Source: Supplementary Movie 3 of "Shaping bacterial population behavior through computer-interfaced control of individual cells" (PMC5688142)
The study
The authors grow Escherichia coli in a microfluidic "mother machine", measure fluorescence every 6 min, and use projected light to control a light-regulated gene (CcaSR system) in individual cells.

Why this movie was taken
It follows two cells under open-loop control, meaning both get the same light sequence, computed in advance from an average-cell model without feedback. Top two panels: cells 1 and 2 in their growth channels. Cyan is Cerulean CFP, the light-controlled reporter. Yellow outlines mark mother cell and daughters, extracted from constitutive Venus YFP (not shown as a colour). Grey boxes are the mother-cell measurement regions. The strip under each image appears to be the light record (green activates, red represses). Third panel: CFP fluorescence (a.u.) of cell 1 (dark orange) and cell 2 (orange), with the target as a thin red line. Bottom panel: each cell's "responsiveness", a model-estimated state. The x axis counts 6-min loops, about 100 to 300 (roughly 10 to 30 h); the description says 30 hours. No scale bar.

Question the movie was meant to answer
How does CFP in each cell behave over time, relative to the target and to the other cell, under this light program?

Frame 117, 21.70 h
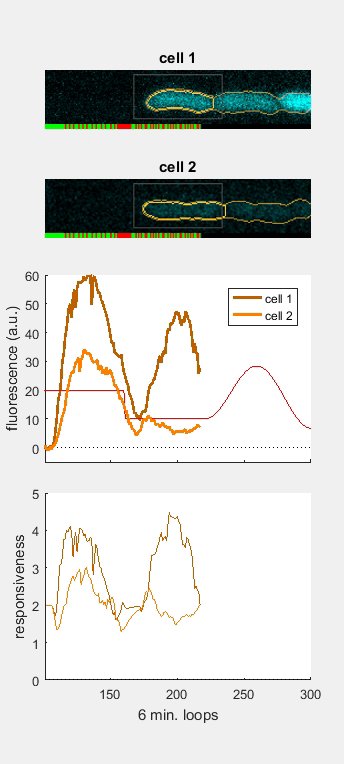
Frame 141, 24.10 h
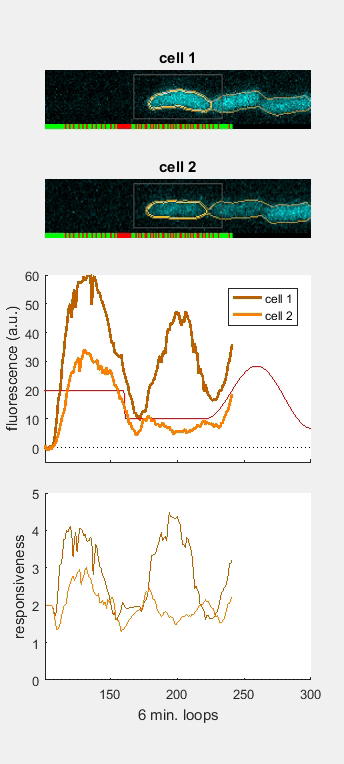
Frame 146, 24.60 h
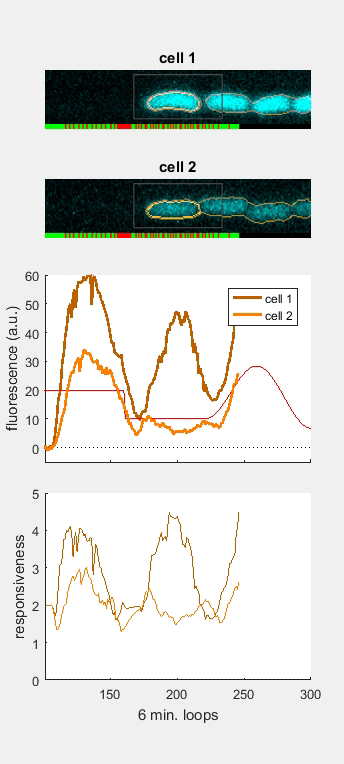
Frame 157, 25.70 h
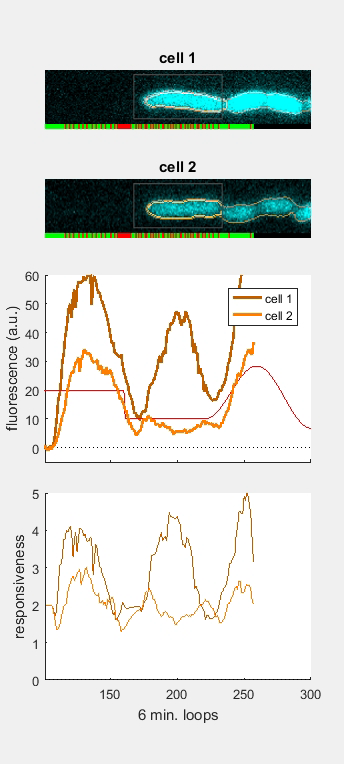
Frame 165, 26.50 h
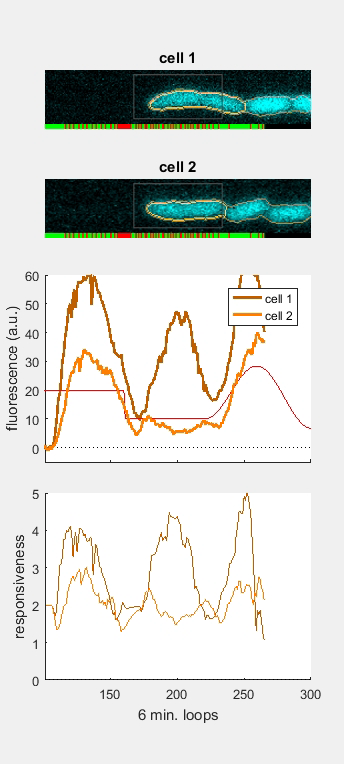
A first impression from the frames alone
At the end of each later surge, the high-output state seems to leave with the departing daughter while the old-pole mother goes dim. Seen: near 20.6 h the mother and new sister are similarly bright. By 21.4-21.7 h the cells farther out are intensely bright, while the mother and her newest neighbour fade and her trace drops from the mid-40s to about 26. The pattern repeats at 25.4-26.5 h: the mother dims beside saturated neighbours, and the 25.9 h sister stays bright too. The 26.6 h sister is as dim as the mother. Established: division alone leaves the concentration of a stable reporter unchanged, so divergence after equal brightness means unequal synthesis or unequal growth. Inference: the end of a surge may be a segregation event in which a limiting component (plasmid copies or a cluster of them, CcaS/CcaR, chromophore supply) goes mainly to the new daughter, rather than a decay inside one cell. The direction is the same each time (old-pole mother low, departing daughter high), which chance predicts only weakly with so few events. Saturation limits measurement.

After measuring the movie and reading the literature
Sister bacteria part ways, in both directions
In one channel of light-controlled bacteria, the outward daughter clearly outshone the fading mother after only 2 of 24 measured divisions, while the mother stayed the brighter one after 10, so the bright state is not handed regularly to the daughter.

The needed direct tests come first: plasmids, sensor proteins and Venus cannot be seen in this movie, and I did not run a change-point test for a step in synthesis at division. The proposed mechanism is therefore untested. Its claimed direction was tested and failed.

Each channel holds an old-pole mother and her descendants under one light program. The first reader saw cell 1's mother fade at the end of two surges while outer cells stayed bright, and proposed that the high state leaves with the daughter.

The fading beside bright neighbours is real at two measurable divisions. At 20.6 h the sisters are born equal and grow equally. The sister is 1.2 times brighter by the mother's next division and 1.8 times brighter four frames after that frame. Per unit of CFP the mother makes 0.56 per hour and the sister 0.90. At 25.9 h it is 0.37 against about 0.97 or more. The 25.1 h pair agrees but is saturated. Light is identical in both channels and barely changes at the first event. The contrast reverses sign over time, so fixed shading cannot cause it.

The direction is not constant. In cell 1 the daughter ends clearly brighter at 2 of 24 divisions and the mother at 10; in cell 2 at 3 and 5 of 22. Over three movies the strong divergences are 9 daughter-brighter and 18 mother-brighter of 77.

My reading is that expression capacity fluctuates, is partly inherited, and diverges between sisters, and that picking the mother's falls selected daughter-brighter cases. A symmetric simulation with one parameter set gives 89% daughter-brighter in such moments. Three results count against this. In the pooled data the daughter gained on a falling mother in only 12 of 31 divisions, though these include light-driven falls. The trend correlation of cell 1 is not seen in cell 2. The sisters may lean toward a brighter mother (p=0.02). At 20.6 h the sister also kept the old rate while the mother dropped, as one unequal partition would look. I put this reading at 65%.

The source paper marks this cell in Fig. 3a and models fluctuating responsiveness that includes plasmid copy number, but I found no sister data in it. PMC7932692, which I opened, already reports plasmid-reporter sisters equal at separation and diverging within two cycles. What is left is an example in light-controlled cells.

One loose end, in a single lineage: after about 26.5 h cell 1's mother and newest sisters make almost no CFP while cell 2 continues in the same light. Raw unsaturated stacks of all open-loop channels would settle it.

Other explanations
(1) Unequal partitioning of plasmid copies or sensor parts at some divisions, random in direction: about 40% as a contributor; compatible with the best explanation. For: both parts are on plasmids (p15A, colE1), the running medium has no antibiotic, and the mother's rate drops after the frame-106 division. Against: no direct evidence; step timing not tested.
(2) Regular transfer of the high state to the new-pole daughter: under 5%. Against: 9 daughter-brighter vs 18 mother-brighter strong divergences.
(3) Bias toward a brighter old-pole mother: about 15%. For: 18 vs 9, p=0.02 on the mean. Against: small, channels clustered, clade-versus-cell comparison uneven.
(4) Old-pole ageing dimming the mother: under 5%; her growth stays near 1.0/h.
(5) Plasmid or sensor loss in the late mother line: about 12%. For: her estimated synthesis in 8-frame bins from 157, 165 and 173 is 146, -16 and 3 units, against 148, 97 and 90 in cell 2 under identical light. Against: one lineage; the light turns mostly red, so recovery cannot be tested. The green fractions printed in a check are wrong and replaced by a check.
(6) Light, fixed shading, focus or saturation: under 5% at frame 106; saturation limits frames 147-165.
(7) Unequal growth: not seen at frames 106 and 159.

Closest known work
Nearest: PMC7932692 (opened, passages). Same: E. coli sisters carrying a medium-copy plasmid reporter are equal in fluorescence just after separation and diverge within about two cell cycles. Differs: no light control and no surge ends. Left as new here: only an example in light-controlled cells, with synthesis rates for two sister pairs.
PMC11578582 (opened, passages): new daughters have more ribosomes and, citing Shi et al. 2020, more gene product. Differs: the present counts lean the other way.
PMC3902917 (search abstract only): high-copy plasmids are randomly partitioned at division.
PMC5688142 (source, opened): reports the fluctuating cell, not its sisters.

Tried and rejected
- First tracker failed in Movies 2 and 4 when the mother shifted; rebuilt with a tracked pole. Some paths are still poor in saturated or dim stretches; short records were left out.
- A check read the light strip from the wrong row; redone in a check.
- Difference between the mother's two halves before frame 106: 0.11 at frame 99, about 0 by frames 103-105.
- Growth difference as the cause: none at frames 106 and 159.
- Constant daughter-brighter direction: contradicted by the counts.
- Pooled test of 'daughter brighter when mother falls': 12 of 31, against the selection model in its simple form.
- Not run: synthesis change-point at division; selection test matched for bright mothers and constant light; Venus control (not in movie).
- The plotted trace was not used for sisters: mother's box only, 97th percentile, cut at 60 a.u.

